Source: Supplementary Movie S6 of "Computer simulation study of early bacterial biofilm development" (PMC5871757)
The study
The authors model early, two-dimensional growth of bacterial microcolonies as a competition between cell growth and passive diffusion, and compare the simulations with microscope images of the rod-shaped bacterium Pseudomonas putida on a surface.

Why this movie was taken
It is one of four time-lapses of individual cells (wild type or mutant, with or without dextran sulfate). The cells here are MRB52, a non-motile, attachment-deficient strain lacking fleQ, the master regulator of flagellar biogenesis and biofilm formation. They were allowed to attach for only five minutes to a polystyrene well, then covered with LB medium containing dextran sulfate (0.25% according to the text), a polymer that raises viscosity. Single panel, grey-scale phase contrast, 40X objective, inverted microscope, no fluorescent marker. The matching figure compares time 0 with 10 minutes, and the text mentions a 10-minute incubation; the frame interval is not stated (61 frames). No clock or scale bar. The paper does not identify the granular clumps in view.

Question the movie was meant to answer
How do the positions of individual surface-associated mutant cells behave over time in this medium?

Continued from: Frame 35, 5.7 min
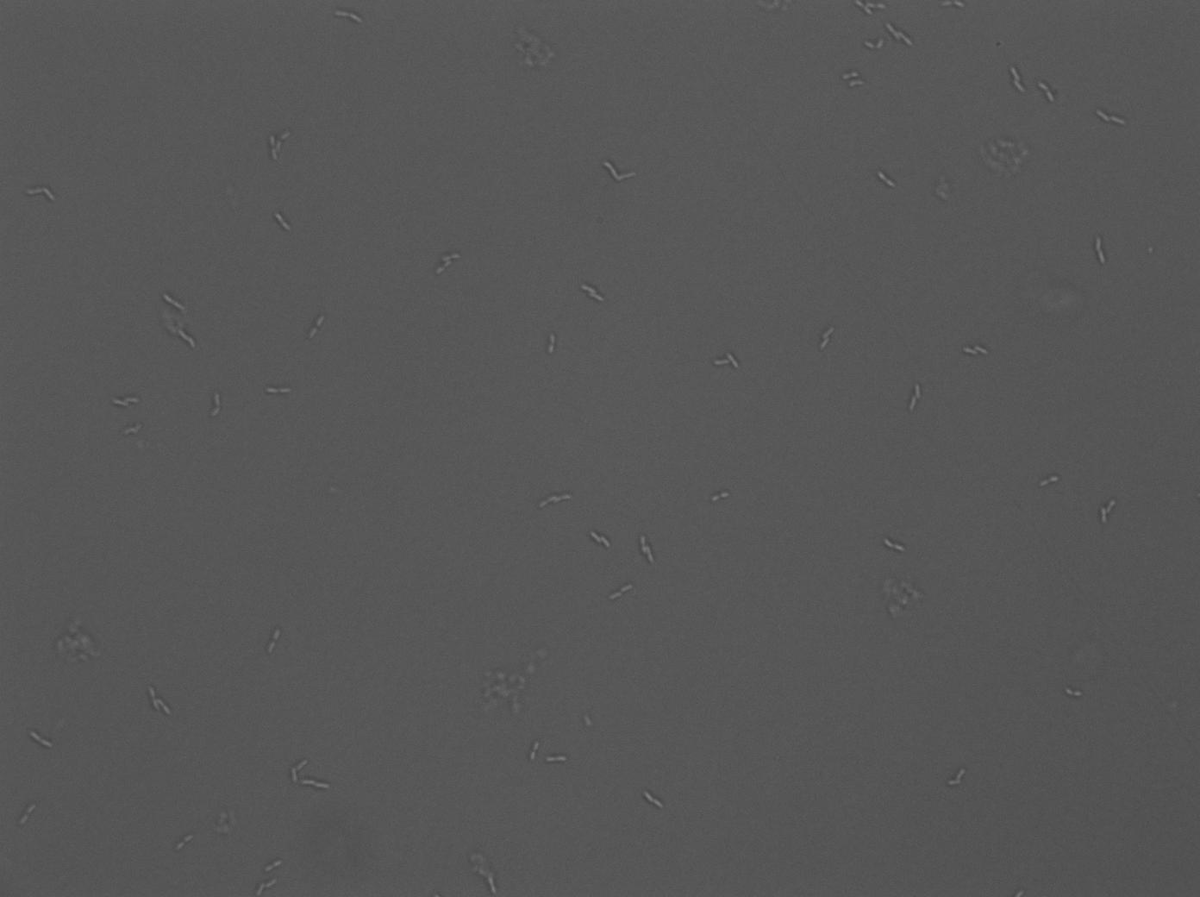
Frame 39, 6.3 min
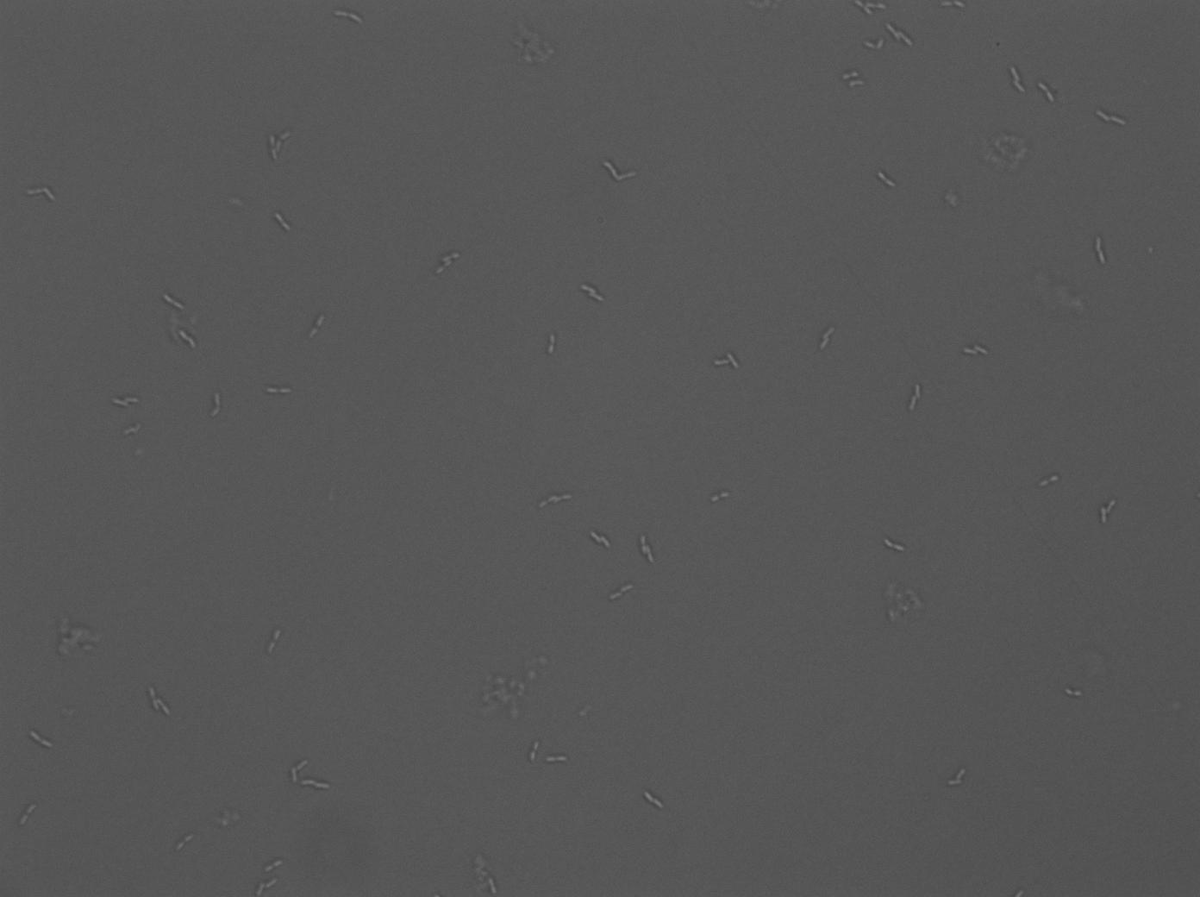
The FleQ-lacking rods stay held in depth as well as sideways: they keep their places, angles and sharpness, while nearby loose material moves into focus. On the right, a smooth, blurred body resolves into a granular patch, probably an aggregate drifting or tilting toward the rods' focal plane, although spreading of its parts could look similar. A faint short body also becomes clearer beside a single rod at upper left. Such bodies therefore probably occupy a layer of fluid rather than one surface.

The small body below the central rods swings from one slant, through a compact pose and a flat one, to roughly the opposite slant within 40 seconds, with little net travel. This repeated turning is what surface contact seems to deny the rods. On the left, the loose cluster overlaps the lower rod further without turning it, so passing contact is still too weak to dislodge a cell.

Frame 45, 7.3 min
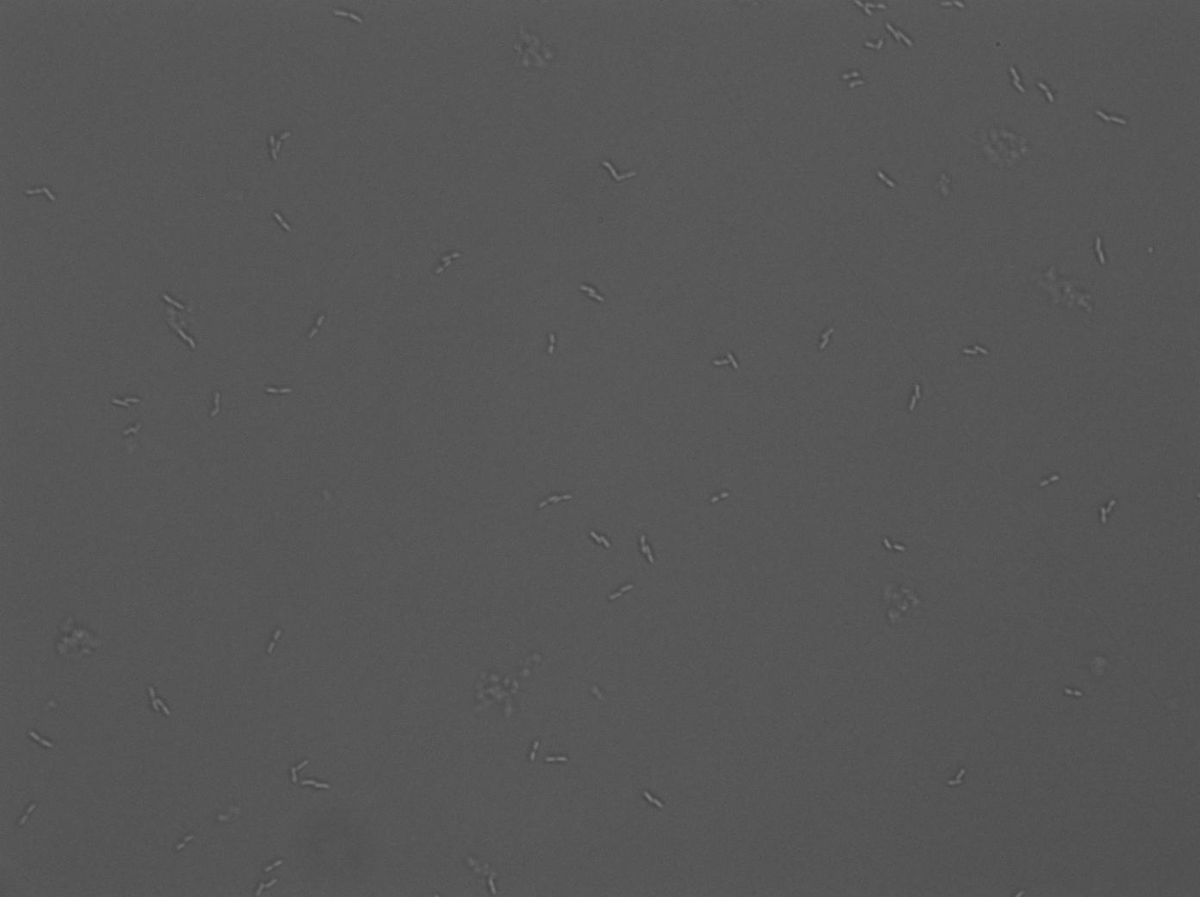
The hold on one growing pair now loosens while the other rods stay fixed. On the right, below the middle of the population, a nearly straight pair opens near the end of this interval: one cell swings by about 20 degrees within 10 seconds and a gap appears at the junction, while its partner does not move. The link between these daughters has probably weakened enough for one to pivot about its surface contact.

Loose material keeps exchanging position and depth. On the left, the cluster that had overlapped the lower rod moves back into the space between the two rods, and that rod stays put at its old angle, so passing contact again fails to dislodge a cell. The small body below the central rods tumbles through upright and flattened poses and travels about a pair's length, mostly in the first 40 seconds. Several other faint bodies shift the opposite way, so diffusion still fits better than a common current.

On the right, the granular patch sharpens further and a second smooth body resolves into small granules, while the short body at upper left fades. Because the rods stay sharp, these opposite changes probably reflect separate movements in depth.

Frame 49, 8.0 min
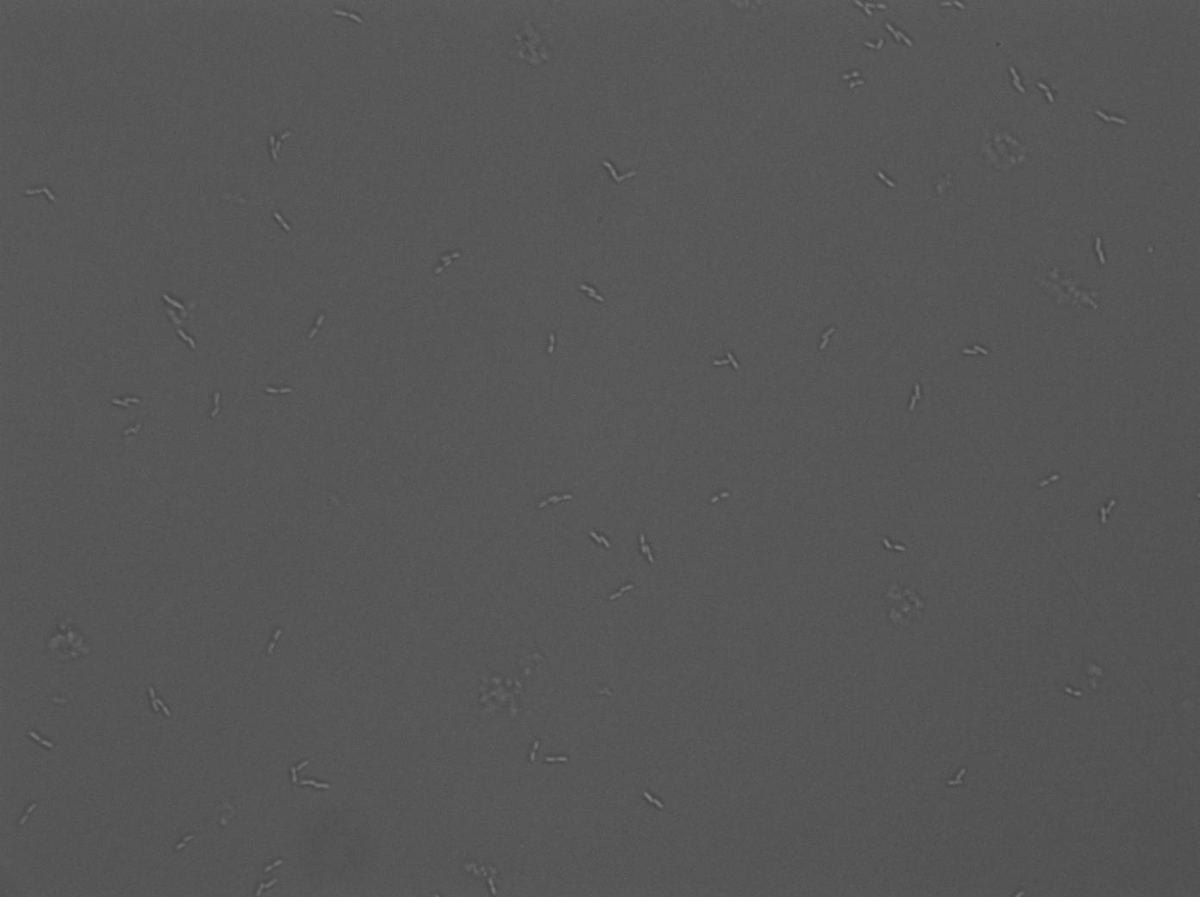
The newly opened pair on the right shows what a partly released rod does: its one free-swinging cell rocks back and forth by up to about 20 degrees between observations, while its partner holds its angle. Reversals like these point to thermal pivoting about a contact that still anchors the cell, rather than a single push from division. The other rods remain held and lengthening, with pairs now spanning about 15% more than at the start.

The small body below the central rods gives a rough sense of how fast an unheld particle can rotate. It passes from one slant through upright and the opposite slant to nearly flat in about 30 seconds, with little net travel. Larger turns could be missed between observations, so this is only a lower limit, but the dextran medium evidently still permits turning that neighbouring rods do not make.

The left and central clumps shift in opposite directions, again favouring diffusion over a current. On the right, a small body edges toward a short rod without clearly displacing it. A granular patch also enters at the upper margin, showing that loose material is still arriving even though no rod clearly detaches.

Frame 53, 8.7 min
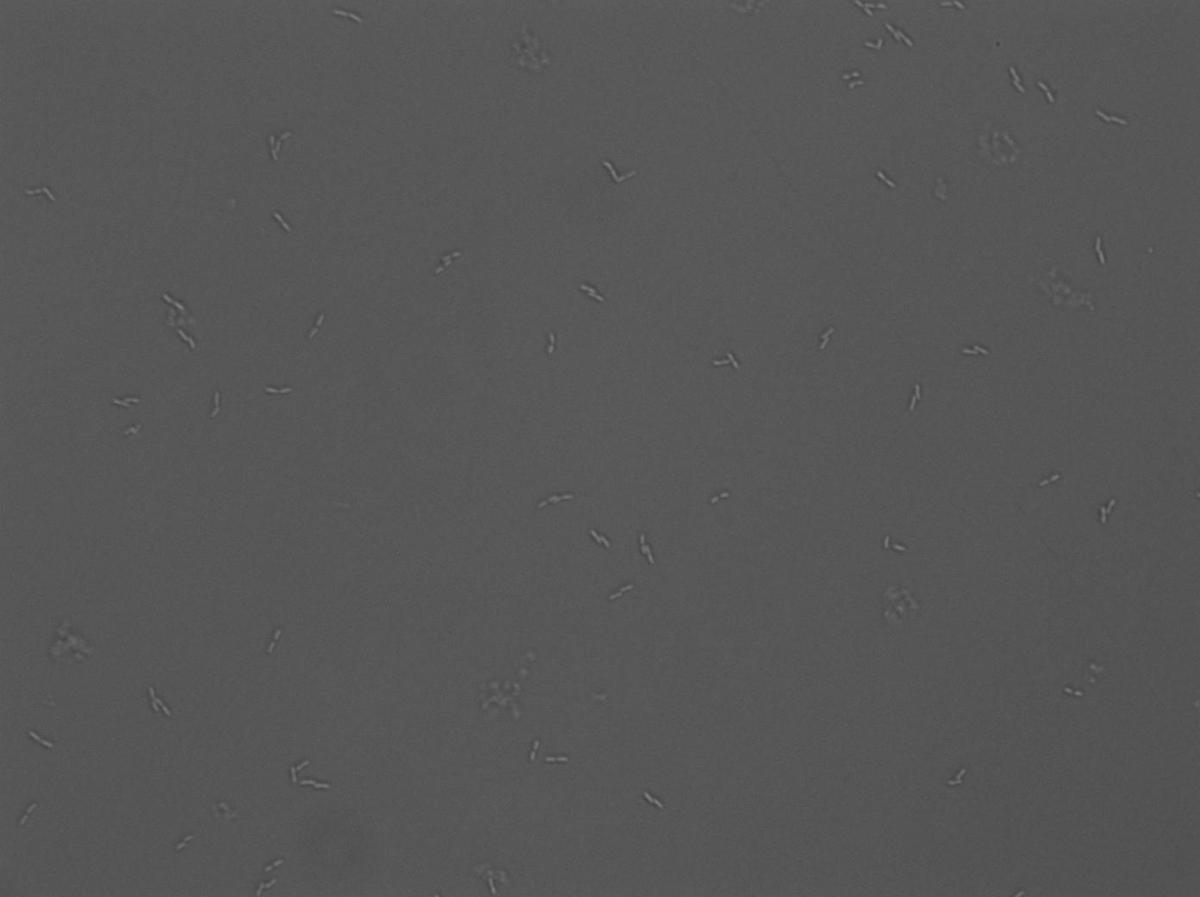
The FleQ-lacking rods still hold their places, but the opened pair on the right confirms that this hold has some give. Its rocking cell swings on to upright and the gap at the junction widens, while the partner stays nearly where it was. This is probably a daughter pivoting about its contact with the surface now that its link to its sister has loosened. The pair has not dispersed.

A second pair, to its upper right, begins to bend: its upper cell turns by roughly 10–20 degrees while the two still touch.

Elsewhere, loose material continues to rearrange without moving the rods. The clump at the lower margin slides further across the end of the upright rod it had been touching, again without visibly turning it, and that rod now shows a pinch at its middle, as expected before division. An elongated faint body at upper left becomes compact, as expected if it turned end-on, and the body below the central rods shifts only slightly. The central rods keep their angles throughout, so most cells remain surface-held even if individual contacts differ in strength.

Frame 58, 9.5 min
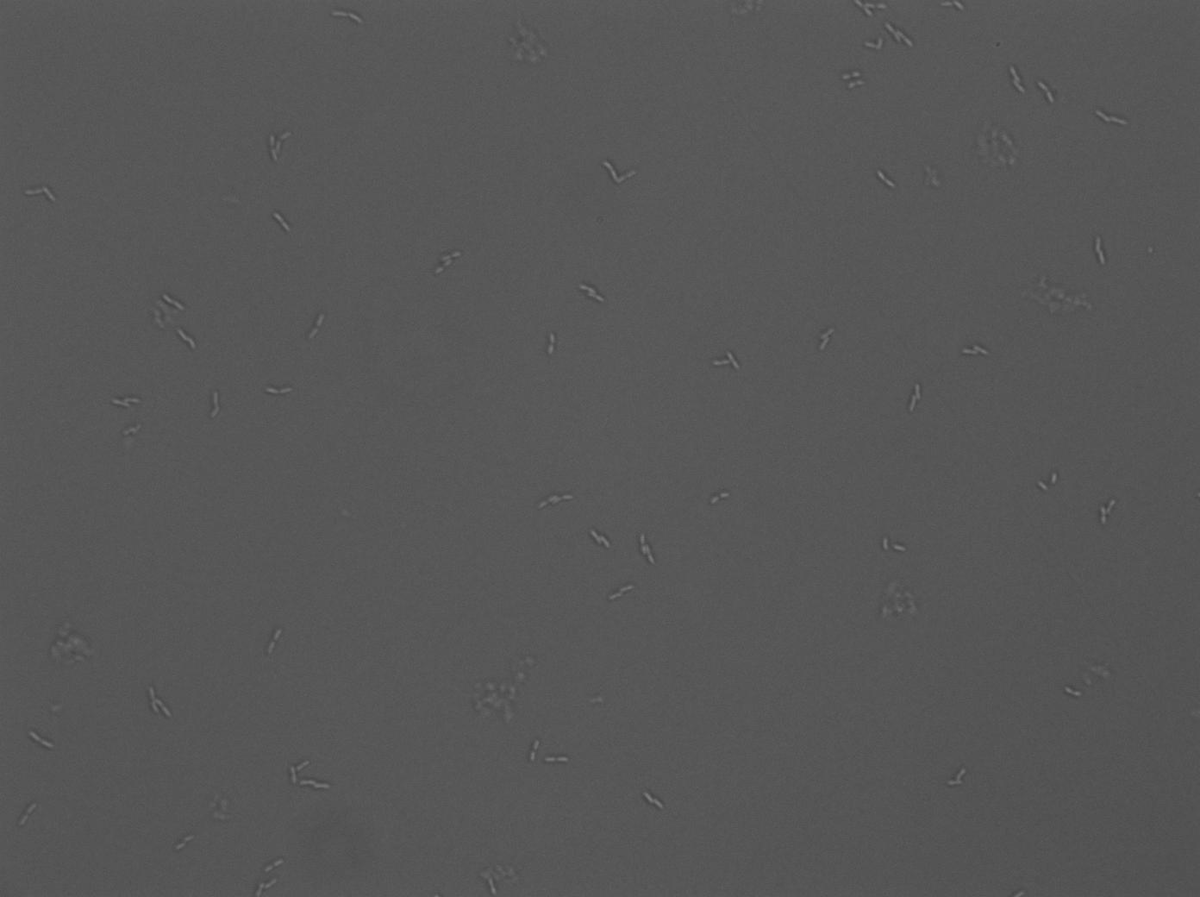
A second pair of FleQ-lacking rods now comes apart, in two separate steps. About 20 seconds into this interval its upper cell turns upright by more than 40 degrees between observations, while its partner stays nearly in line. Some 30 seconds later the partner swings to the opposite slant and a clear gap opens. Both cells remain close to where they were. Abrupt turns with rests between suggest daughters parting as their last shared wall link fails, with surface contact holding them in between; loss of grip with thermal pivoting would look similar, and nothing here reports the septum.

The pair that opened earlier shows that free pivoting is possible once sisters separate: its upright cell leans past vertical toward its partner and comes back within about half a minute, and the partner never turns.

Neither pair disperses, so daughters can separate yet remain neighbours, as an early microcolony requires. Other rods stay fixed, while the small body below the central cells turns from flat to upright and back, and the left-hand cluster slides outward past its neighbours.

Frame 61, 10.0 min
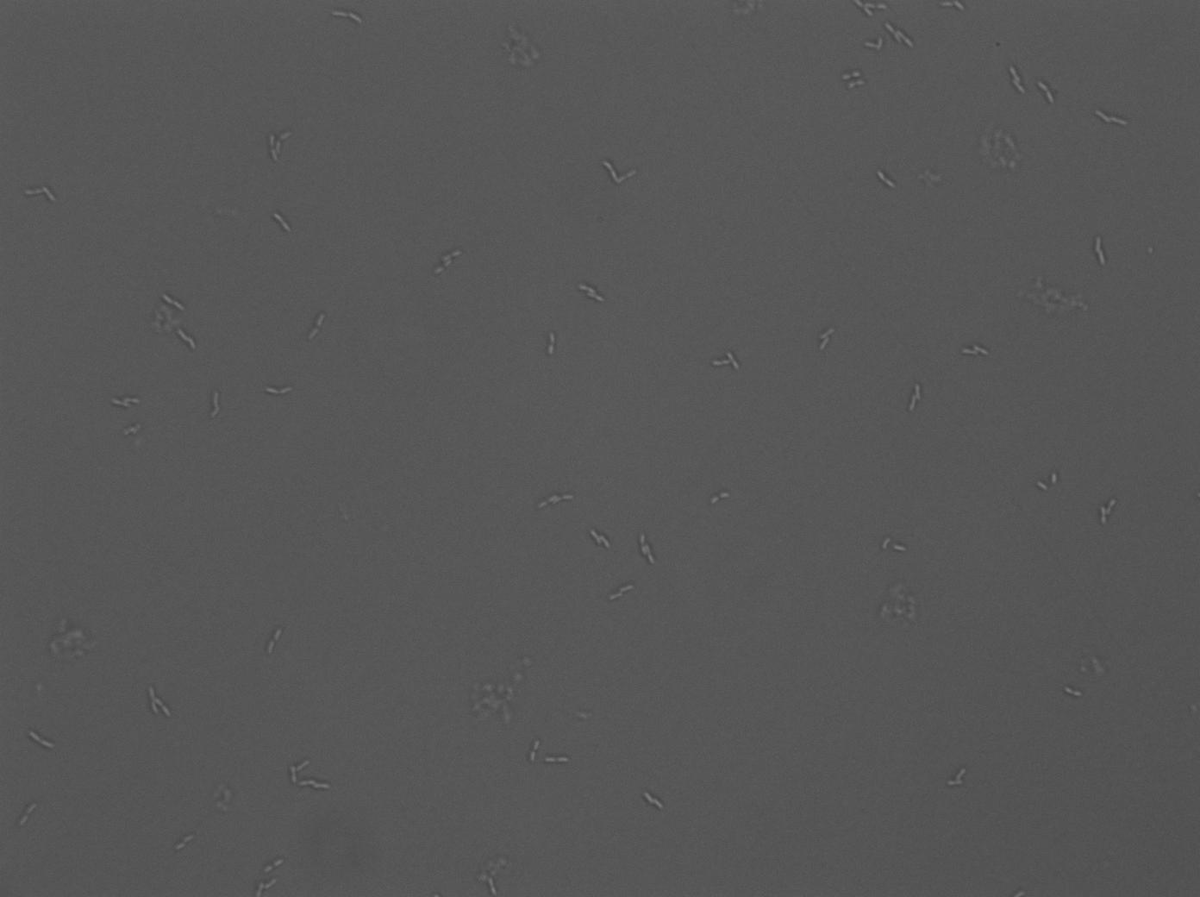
The FleQ-lacking rods end the ten minutes still held almost everywhere, longer by about a fifth per pair, but one separated pair on the right shows that a rod can stay put and still pivot. Its upright cell leans its upper end toward its partner again, step by step over the last 30 seconds, while the partner stays put. A cell held mainly near one end would swing this way when buffeted, and repeated leaning to and fro fits thermal pivoting better than a single release of strain. The other reoriented pair keeps its arrangement, so its abrupt turns could still mark a breaking wall link.

The small body below the central rods drifts by over half a pair's length, and a right-hand patch reshapes as it moves off a short rod without displacing it. In this medium, then, loose material diffuses while contacting cells mostly stay. Because the same mutant wanders and turns freely in the companion movie without dextran sulfate, the polymer probably supplies most of this hold, by a route this movie does not reveal.

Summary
These FleQ-lacking *P. putida* cannot swim, and their adhesion is impaired; on polystyrene in plain medium such cells show Brownian motion and are not immobilised (PMC5026340). Under dextran sulfate, from 0 to 10 minutes, almost every rod and pair kept its place, while nearby granular bodies tumbled and drifted in differing directions. Clumps overlapped rods repeatedly at the lower margin (at the start, near 3 minutes and often after 5 minutes) and on the left (about 6.3 minutes) without dislodging them. Dextran sulfate therefore probably holds the cells, and by promoting contact with the polystyrene rather than by viscosity alone.

The held cells kept growing: pairs spanned about 5% more at 2.3 minutes, 10% at 5 and 22% at 10, equivalent to a doubling in about 36 minutes, although widening gaps contribute. Growth and division also rearranged neighbours locally: an upper-right pair split into two offset cells between 0.8 and 1.0 minutes, and two right-hand pairs opened from about 7.2 and 8.7 minutes. Even then, partners stayed close, keeping the early condition for a microcolony.

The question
Individual surface-associated mutant cells stay almost fixed in this medium. The frames at 0, 1.3, 5.7, 8.0 and 10.0 minutes show the same rods in the same places, with a typical pair's centre shifting by less than a twentieth of its length and no clear detachment. The changes are local: lengthening, kinking, separation within pairs and occasional pivoting, clearest on the right after 7.2 minutes. In the companion movie of the same mutant without dextran sulfate, most single rods wander, turn and tip on end, commonly by more than half a cell length per frame, so the stability goes with the polymer. Each condition is a single field, however, and neither movie separates drag from polymer-promoted contact. Ten minutes also cannot show whether stable daughters build a compact microcolony.

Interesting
First, many pairs bend or slide past one another as they lengthen; the V-shaped pair and the T-shaped pair extend while staying in place. Growth against surface-held cell bodies could push the inner ends aside. I am confident of lengthening, less of the mechanism. Membrane-labelled cells at higher magnification, with and without a division inhibitor, would test it.

Second, the late turns on the right differ. One cell rocks to and fro from about 7.3 minutes, as if pivoting on one held end; another pair turns in two abrupt steps, at about 9.0 and 9.5 minutes, and then rests, which could be a wall link breaking. The turns are certain, the causes are not. Fast imaging with a septum marker and surface-sensitive interference microscopy could distinguish these.

Third, loose bodies here diffuse only about two to three times more slowly than free rods without dextran sulfate, while the rods hardly move. That points to an added attraction to the surface. Depletion, in which excluded polymer presses bodies together, clumps suspended *Pseudomonas aeruginosa* in other polymers (PMC9243289) and might also explain the cohesive granular clumps, but these could be precipitate. I am unsure. An uncharged polymer of matched viscosity, a dextran sulfate dilution series, DNA and viability stains, and cell-free medium would help.

